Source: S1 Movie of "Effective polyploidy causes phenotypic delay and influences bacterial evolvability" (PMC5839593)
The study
The authors introduce defined mutations into Escherichia coli (MG1655 derivatives) at a known time by recombineering, in which single-stranded DNA is electroporated into the cells, and ask how long a new mutation takes to change the phenotype and why.

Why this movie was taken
It is a single-cell experiment following one microcolony. The strain carries a constitutively expressed YFP gene broken by three consecutive stop codons; the introduced DNA corrects them. YFP fluorescence (shown green) therefore reports expression from repaired gene copies, and its intensity is expected to depend on the number of functional copies. After electroporation and 30 min recovery, cells were placed on an agarose pad at 30°C and imaged with a 100x objective. Single panel: phase contrast (grey) overlaid with fluorescence. Images were taken every 5 min for up to 16 h; no clock or scale bar is visible in the frames seen, and the time span of this clip is not stated. Electroporation stress can make some cells filamentous.

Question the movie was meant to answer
Which cells, if any, become fluorescent as the microcolony grows, when, and how does fluorescence change along different lineages over successive divisions?

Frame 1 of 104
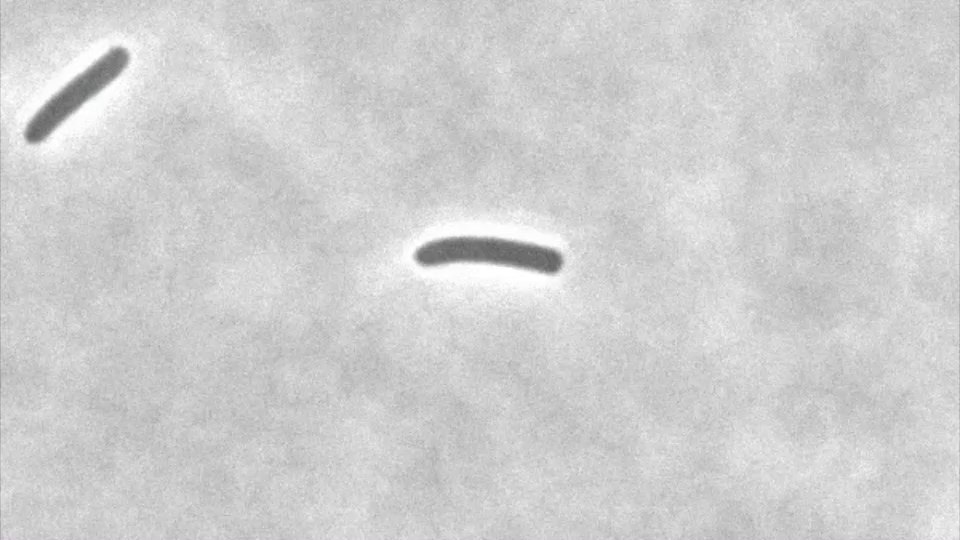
Two isolated *E. coli* rods have recovered from electroporation and sit on the agarose pad, and the one with open space around it is the likely founder of the microcolony. Each carries a YFP gene that is always transcribed, but three stop codons end translation early, so no working fluorophore forms. In recombineering generally, the single-stranded DNA anneals at a passing replication fork and is built into one new strand. The edit therefore starts in one strand of one gene copy, while a growing cell often holds several chromosome copies because replication rounds overlap. Replication must resolve that mismatched duplex, and division must sort edited from unedited chromosomes. YFP must also be made and mature, and being stable, it is diluted mainly by growth. The movie can thus show how a single edit spreads, or fails to spread, through a family tree.

Neither cell shows YFP fluorescence now, so neither has detectable functional YFP; that does not tell us whether the DNA is already edited. Both cells are uniformly phase-dark, which suggests intact, dense cytoplasm. The founder is long and gently curved with no clear septal constriction, so it is probably elongating before division, perhaps delayed by electroporation stress.

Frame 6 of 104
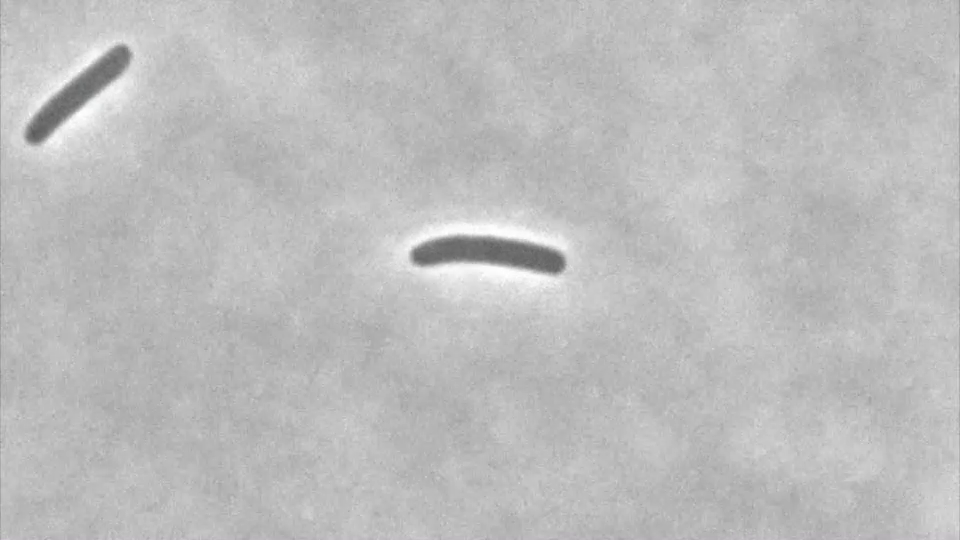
The founder has resumed growth but is still in its slow early phase. It has lengthened by only about 5% at unchanged width, with both poles moving slightly outward. That fits the known *E. coli* growth mode, in which new peptidoglycan is inserted along the side wall while the poles stay largely inert. The neighbour has lengthened even less, barely above what can be measured. Both cells are probably still adjusting to the pad and recovering from electroporation, although the uncertain frame timing prevents a reliable growth rate.

The founder shows no septal constriction, so it is adding mass and probably replicating DNA without yet dividing. It also shows no YFP fluorescence. That silence fits an unedited cell, but equally an edit too recent, or in too few gene copies, for enough YFP to have been made and matured. With so little growth, dilution cannot explain the lack of signal.

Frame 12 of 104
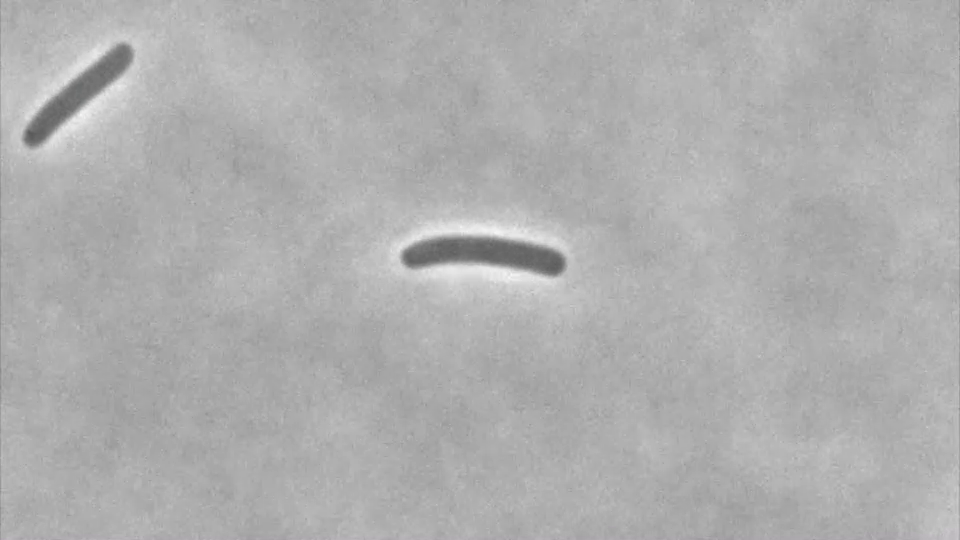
Both cells are still in the slow growth phase, adding cell wall and mass without dividing. The founder has lengthened by another 6% or so at constant width, a pace about the same as before. The neighbour is now also clearly longer, by about 6% since the start, so it is alive and growing, which the previous interval could not show. Nearly every image is shown twice, so if each new image is one 5 min acquisition, the founder would need roughly three hours to double. That is still far slower than healthy *E. coli* at 30°C, which suggests lingering electroporation stress or adaptation to the pad.

Nearly all of the founder's extension shows as outward movement of one pole. The neighbour extends at both ends, so stage drift is an unlikely cause. The other pole is probably held by the pad while side-wall growth pushes the free end, so this need not mean polar growth.

Neither cell shows a septum or YFP fluorescence. With growth this slow, replication and protein synthesis are probably slow as well, so the lack of signal still cannot rule out an edit.

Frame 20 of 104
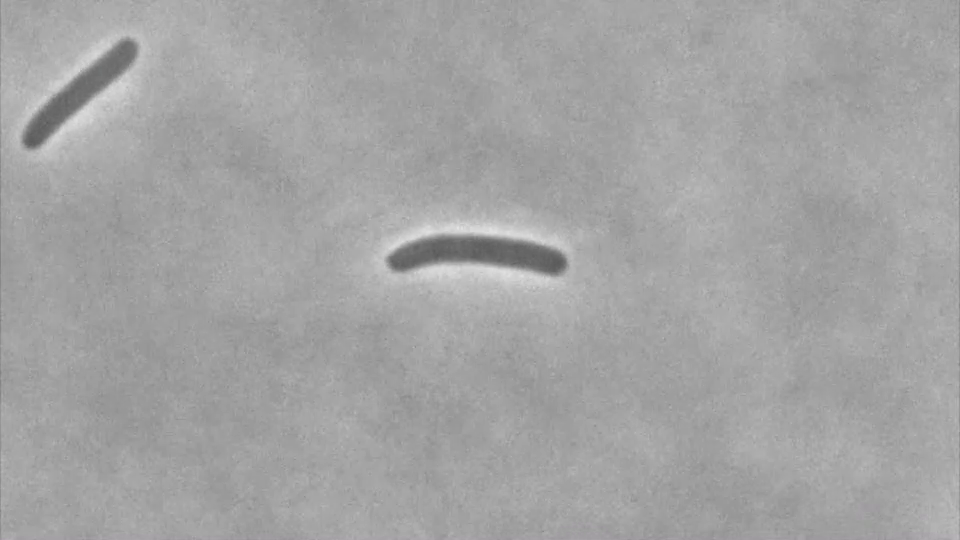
Both cells keep elongating without dividing, and the founder is still in the slow growth phase. It has lengthened by about another 10% over four new images, gradually and only slightly faster than in the previous interval. It is now more than a fifth longer than at the start, with constant width and no constriction, so wall synthesis has continued while division has not visibly begun. The neighbour has gained perhaps 6%. At one new image per 5 min, with nearly every image shown twice, some 45 min have passed and the founder would now double in about two and a half hours.

The founder still extends mainly at one end, and that end follows the cell's existing curve. This fits wall insertion along an already bent side wall, with the other pole probably held by the pad.

Neither cell shows YFP fluorescence. Any edited gene copy has therefore not yet produced detectable mature protein, and the added volume is too small for dilution to be hiding much.

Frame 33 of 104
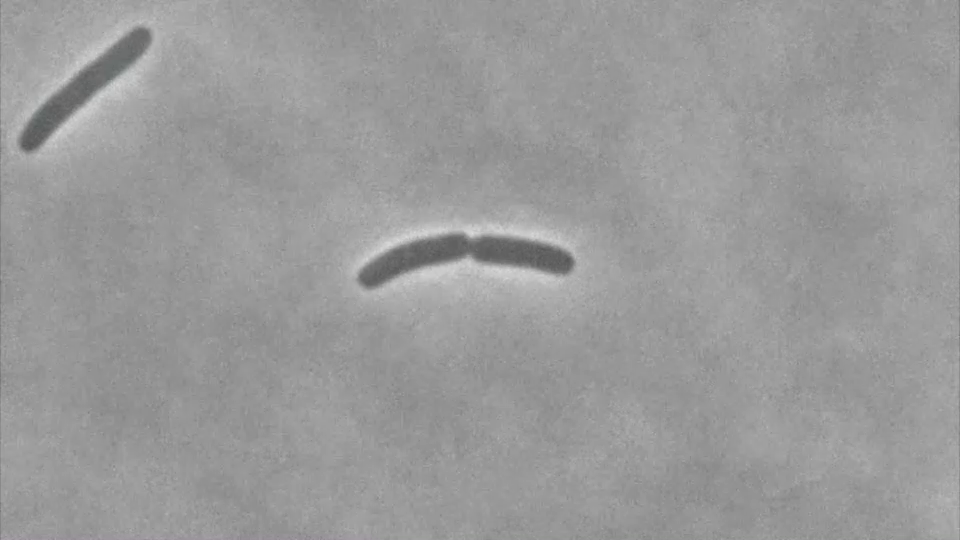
The founder has made its first division septum, so its division machinery works despite electroporation. It first elongated without any visible constriction; a shallow notch then appeared near midcell and deepened within a few frames to a nearly complete cleft. In *E. coli* generally, an FtsZ ring guides septal wall synthesis, while the Min system and nucleoid occlusion help place it between segregated chromosomes. The daughters still touch end to end and now meet at a slight angle, but phase contrast cannot show whether their cytoplasms have separated. One is slightly longer.

The founder gained about 20% in length, and the neighbour about 15% without constricting. Both are growing somewhat faster per frame than before, consistent with recovery.

The founder's daughters show no clear YFP fluorescence, and any tint in the neighbour is too faint to call. Division has probably begun distributing the founder's chromosomes between two lineages, so any edited copy could now be in only one of them.

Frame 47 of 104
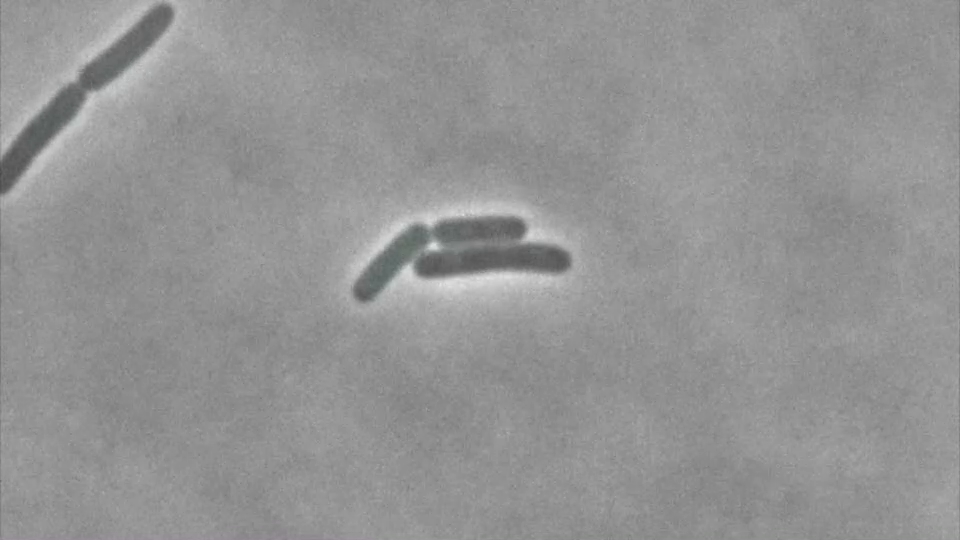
One granddaughter of the founder has begun making functional YFP, the first good evidence of a repaired gene in this family. The founder's two daughters first separated fully and slid alongside each other as they grew against their shared end. The longer daughter then divided quickly, and its outer product now shows faint YFP fluorescence along its whole length. The inner product shows a trace at most, and the undivided aunt shows none.

YFP already present in the mother should have been shared between both products. Their difference therefore probably means the outer cell inherited an edited chromosome and has since made more YFP, although one early, weak signal cannot exclude a repaired copy in its sister.

Growth has sped up: the daughters' lineages gained roughly half or more in length, compared with about 20% over the previous, similar interval, so recovery is well under way. The neighbour has also constricted, almost completely, into two cells without YFP, so its earlier possible tint was probably not real signal.

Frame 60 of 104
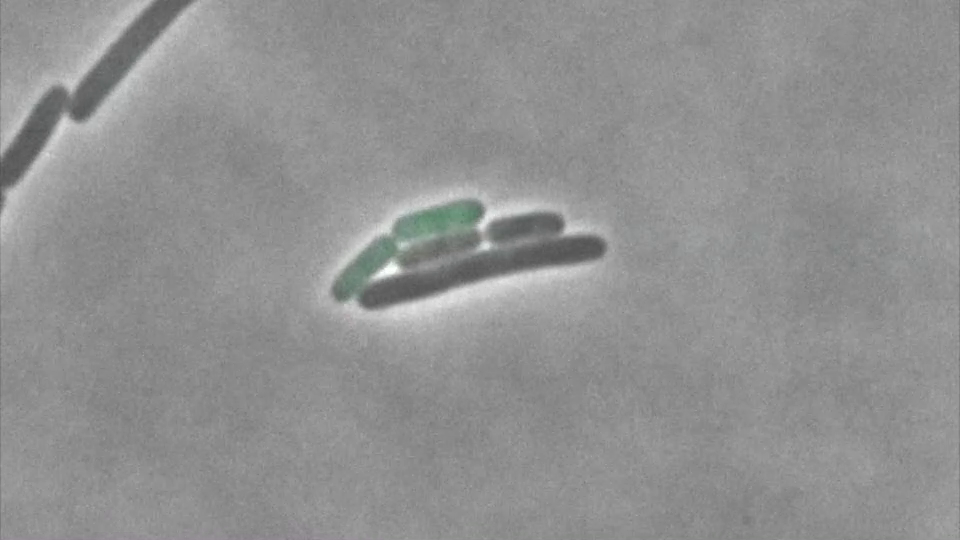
The edited lineage is now making YFP faster than growth dilutes it. The outer granddaughter brightened, constricted and divided into two clearly fluorescent cells; its lineage gained roughly three quarters in length, so stored YFP alone would have faded. The daughter that swung alongside its cousins is the brighter one. Both inherited YFP from their mother, so fluorescence in both does not prove that both carry an edited copy. The difference may mean the brighter cell has more repaired copies, with the mother still mixed.

The inner granddaughter also divided. Its product beside the bright cells has only a faint tint, which could be a little inherited YFP or glow from its neighbours, and the other stays dark. This supports the edit having gone to the outer branch.

The aunt grew about 60% without constricting or fluorescing, becoming filament-like. Its division probably lags through lingering stress, while its mass growth continues. The unrelated neighbour's descendants also grow without YFP.

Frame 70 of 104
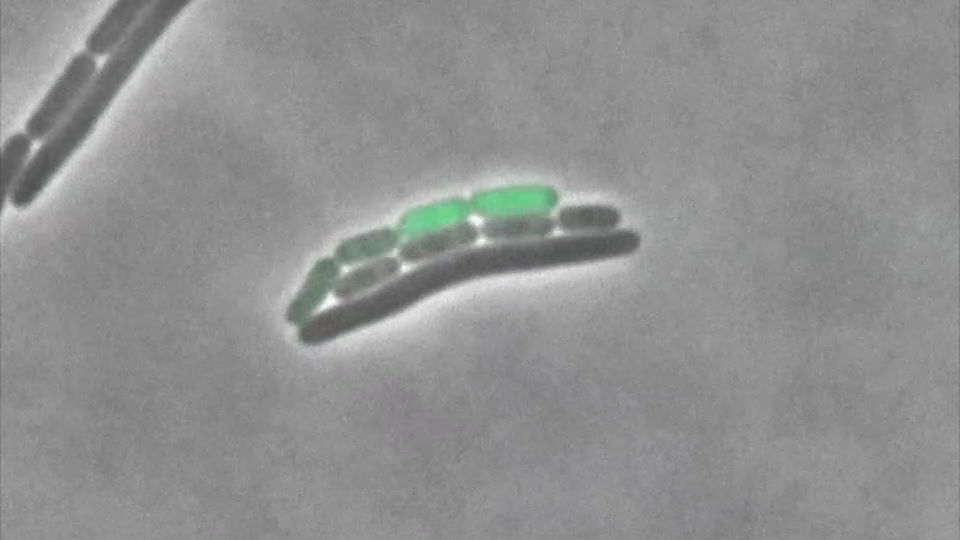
The repaired gene now seems to have sorted cleanly into one branch. The brighter outer cell lengthened by about 70% while its YFP rose strongly, so synthesis far outpaced dilution. It then divided into two similarly bright cells, probably each with a repaired copy. Its dimmer sister lengthened by about 60% and also divided, but both daughters are dim and fading. That fits YFP inherited from a mixed mother being diluted without replacement, so the earlier idea that the sisters differed by "more" repaired copies is probably better read as some versus none.

The inner cells divided slightly earlier, giving four cells with only a slight tint, most likely traces of old YFP, background or glow from bright neighbours. They show no sustained rise.

The aunt gained roughly 40% in length without constricting or making YFP, and its filament has bent alongside its dividing relatives. Growth and division therefore remain uncoupled there. The unrelated neighbour's family also divides and elongates without YFP.

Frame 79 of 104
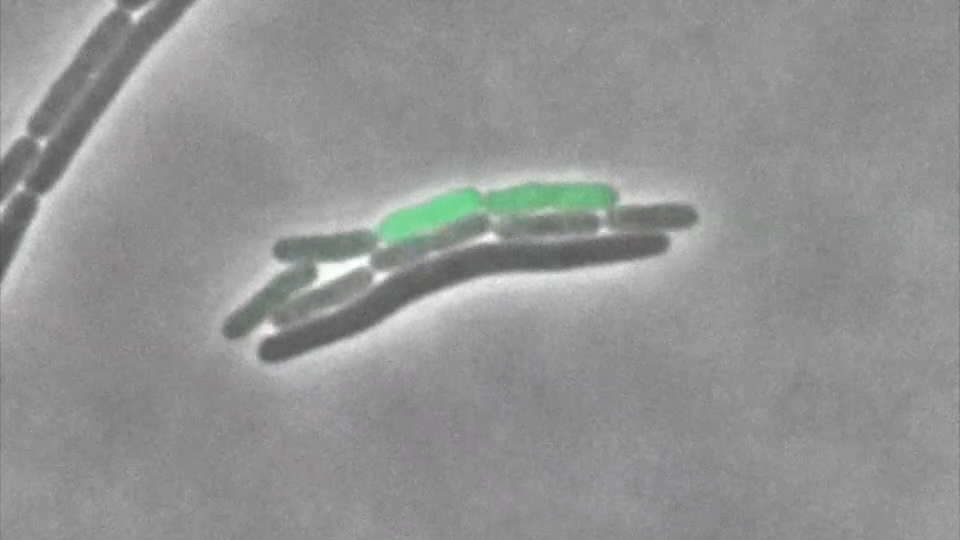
The two bright sisters are now diverging, so last note's reading that each had a repaired copy looks doubtful. Both lengthened by about half without dividing. The one beside the dim cousins stayed at the display's brightness ceiling, so it very probably kept making YFP to offset dilution, though the ceiling hides any rise. Its sister began close to the same level but faded by about a fifth, mostly late in the interval, as expected if inherited YFP were diluted with little replacement. Their mother was therefore probably still mixed, with one daughter receiving the edited chromosome and the other mainly its protein. Fewer repaired copies in the fading cell remain possible.

The dim pair grew by about 60% and faded further, supporting loss by dilution. As they lengthened, they pivoted at their shared end and began to overlap. The four inner cells also lengthened without a sustained rise in YFP.

The aunt is still an undivided, non-fluorescent filament, but it gained only about 20%, and a cousin now extends past one end. Its elongation is lagging as well as its division.

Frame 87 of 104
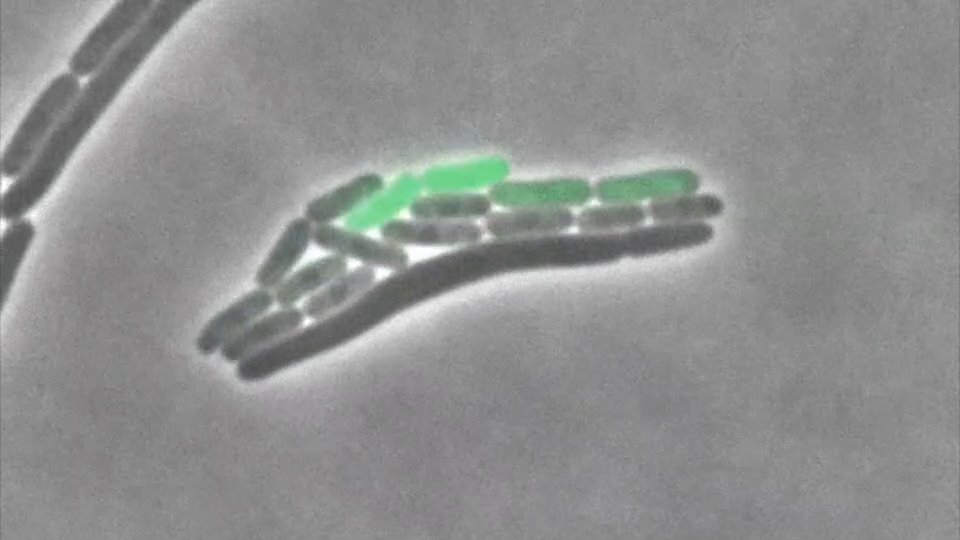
The repaired allele now looks close to fixed in the bright branch. The brightest cell grew by about half and divided into two daughters that both sit at the display's brightness ceiling, so YFP synthesis probably kept pace with dilution. At the last two divisions the sisters soon diverged, but these have only just separated, and both start with their mother's YFP. They probably both carry repaired copies, yet only sustained brightness will show it.

Their aunt, the fading cell, grew a similar amount and split slightly earlier into two matching, dimmer daughters. Their signal fell by nearly a third while length rose by half, so the family's total YFP barely changed. That fits inherited YFP being diluted without replacement. The dim pair also divided into four cells and is now nearly indistinguishable from the inner cells, which doubled from four to eight without any rise in YFP.

Crowding is buckling the chains: elongating cells slide past and tilt against their relatives, opening small gaps. The non-fluorescent filament gained only about 15% in length, while its middle widened by nearly a tenth. A notch near one end has persisted and deepened over the last few images, so it is probably the filament's first constriction.

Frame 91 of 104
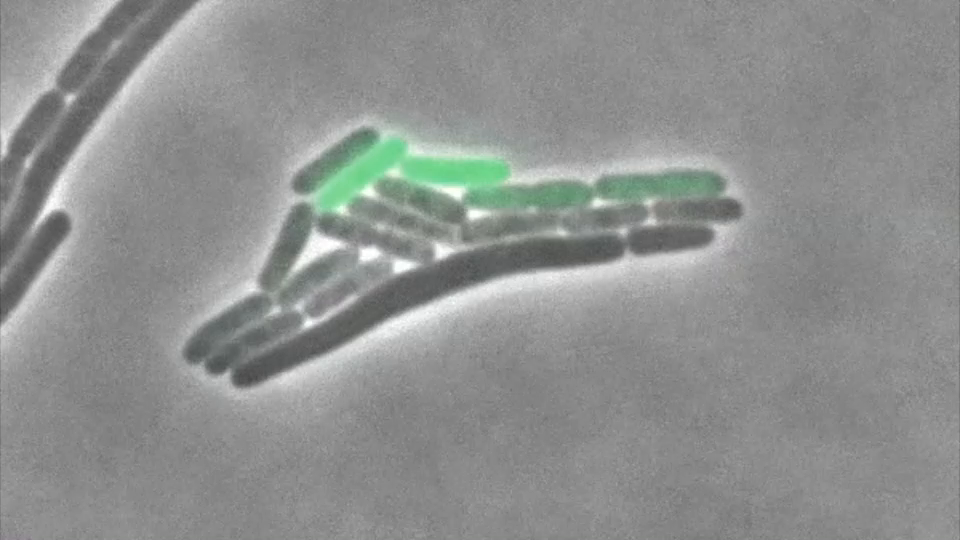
The filament has finally divided, cutting a normal-sized, non-fluorescent cell from one end. The septum deepened at the earlier notch until the pieces looked separate, leaving roughly four-fifths of the length undivided. Filaments of uropathogenic *E. coli* likewise mostly divide near their ends, releasing a small cell [PMC9233674]; here Min oscillations may favour that site, and the end piece probably carries a segregated chromosome, but neither is visible. Division has resumed while elongation nearly stalls: the two pieces together gained at most a few percent, while most relatives gained 20–25%. The filament has also thickened along its middle, nearly a third wider than at frame 60, so part of its growth has gone into girth.

Both brightest sisters lengthened by about 20–30% and stayed at the display's brightness ceiling, so both probably make YFP from repaired copies, although that ceiling could hide a difference. Their dimmer cousins grew similarly and faded together, continuing to fit dilution of inherited protein. The inner cells show no YFP rise.

As the bright sisters grew, their chain buckled further, and one slid alongside a dim relative, which swung outward, while the cells beneath them tilted into nearly parallel rows.

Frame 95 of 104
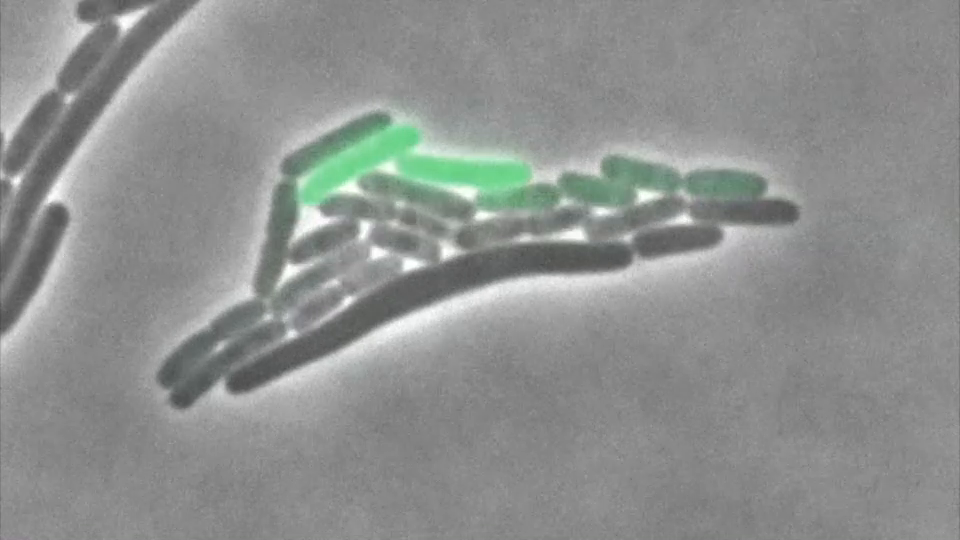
The dim branch has completed another division while the bright branch only elongates, so the two differ in division timing as well as YFP. Both dim cousins constricted near midcell and split, giving four similarly dim cells. Their lineages grew about 20–25% and faded to match: in the outer pair, farthest from the bright cells, total YFP stayed constant, as expected if a stable inherited protein is shared out and diluted. The two brightest sisters lengthened by about 20% without visible constriction and stayed at the display's brightness ceiling. That strengthens the case that both make YFP from repaired copies, because their cousins, once nearly as bright, faded well below it within a comparable amount of growth. Their later division is probably ordinary cell-cycle variation.

Several inner cells also divided, and none gained YFP. Growth seems to have loaded these chains until fresh division joints gave way: one inner daughter swung abruptly into an open gap, and the dim chain buckled so that the middle daughters overlapped.

The filament and its cut-off end piece each gained only a few percent in length, without YFP or a new septum. Slow elongation therefore persists in both pieces, and the division did not restore it.

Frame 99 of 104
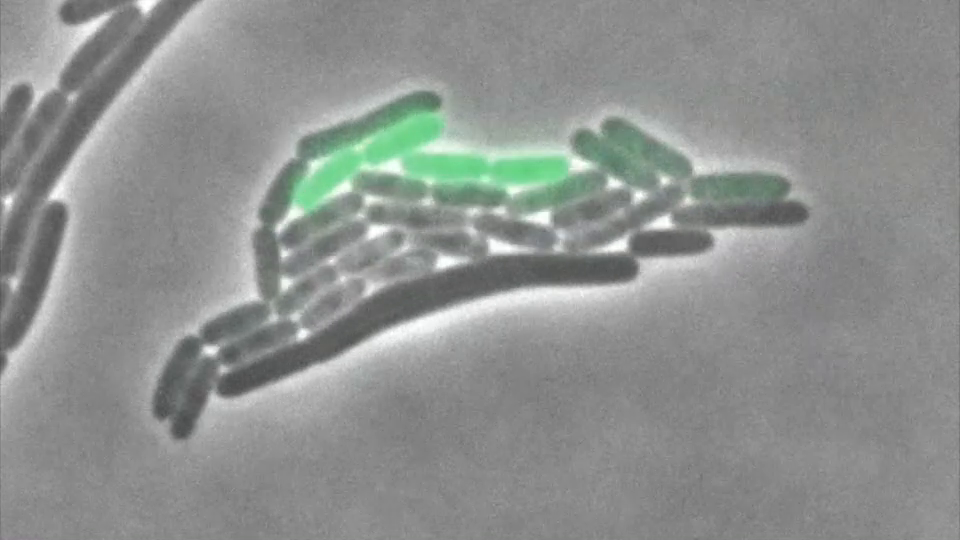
The bright branch has completed a whole generation since its last division, and its two brightest sisters have each become two cells, giving four at the display's brightness ceiling. Both sisters lengthened by about 20–25%, pinched near midcell and split almost together. Had either inherited only protein, nearly doubling in length since birth should have roughly halved its YFP, as happened in the fading cousins. Both sisters therefore very probably carry repaired copies, consistent with a branch now fully edited, though display saturation could mask a difference.

The four dim cells lengthened by about 25% without dividing and show no renewed YFP rise. Two of them now overlap side by side after one pivoted outward, probably pushed by growth along the chain. Several non-fluorescent cells also divided, and growth swung the pair at the colony's far tip around the filament's end.

The filament gained only a few percent and its end piece did not measurably lengthen, so their elongation remains nearly stalled. A slight narrowing near the filament's opposite end may be a new constriction.

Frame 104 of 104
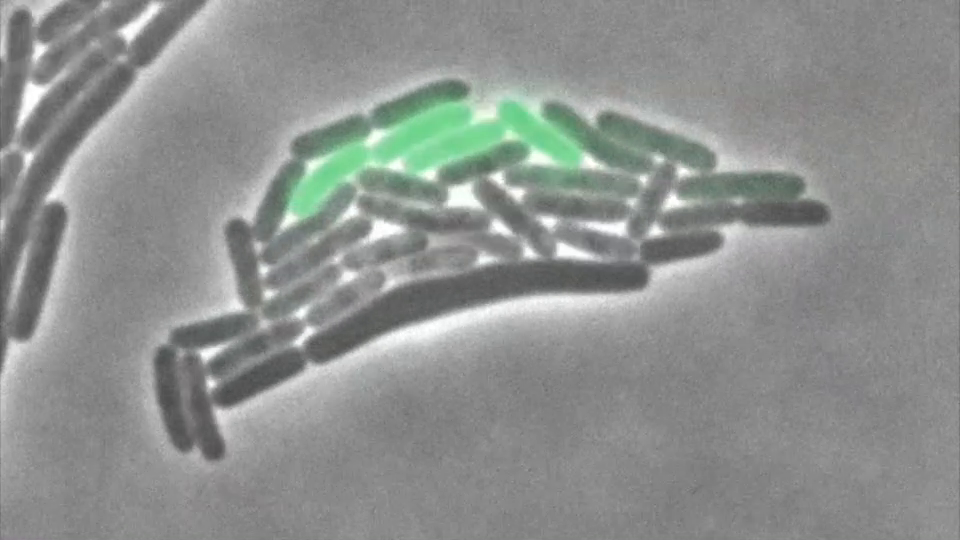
The repaired allele appears settled in one branch: all four brightest cells lengthened by about a fifth and stayed near the display's brightness ceiling, so YFP synthesis very probably still offsets dilution, although saturation hides differences among them. At each of the first four divisions along this line, apparently only one product kept the edit; after that, both did. One edited strand among roughly eight gene copies in the founder could explain this, which is a guess. In a model of such effective polyploidy, only about one lineage in as many as there are gene copies ends up fully mutant, after a delay of several generations [PMC7307788], which would leave most of this colony non-fluorescent.

The dim cells elongated with no renewed YFP rise, further supporting inherited protein without a functional gene.

The filament cut a second normal-sized, non-fluorescent cell from its opposite end. Both its ends can therefore divide, while total length gained only a few percent. The unrelated family's long undivided cell also divided in this interval, again without YFP.

Growth pressure buckled the bright chain at a division joint and turned two inner cells steeply across their neighbours, opening gaps.

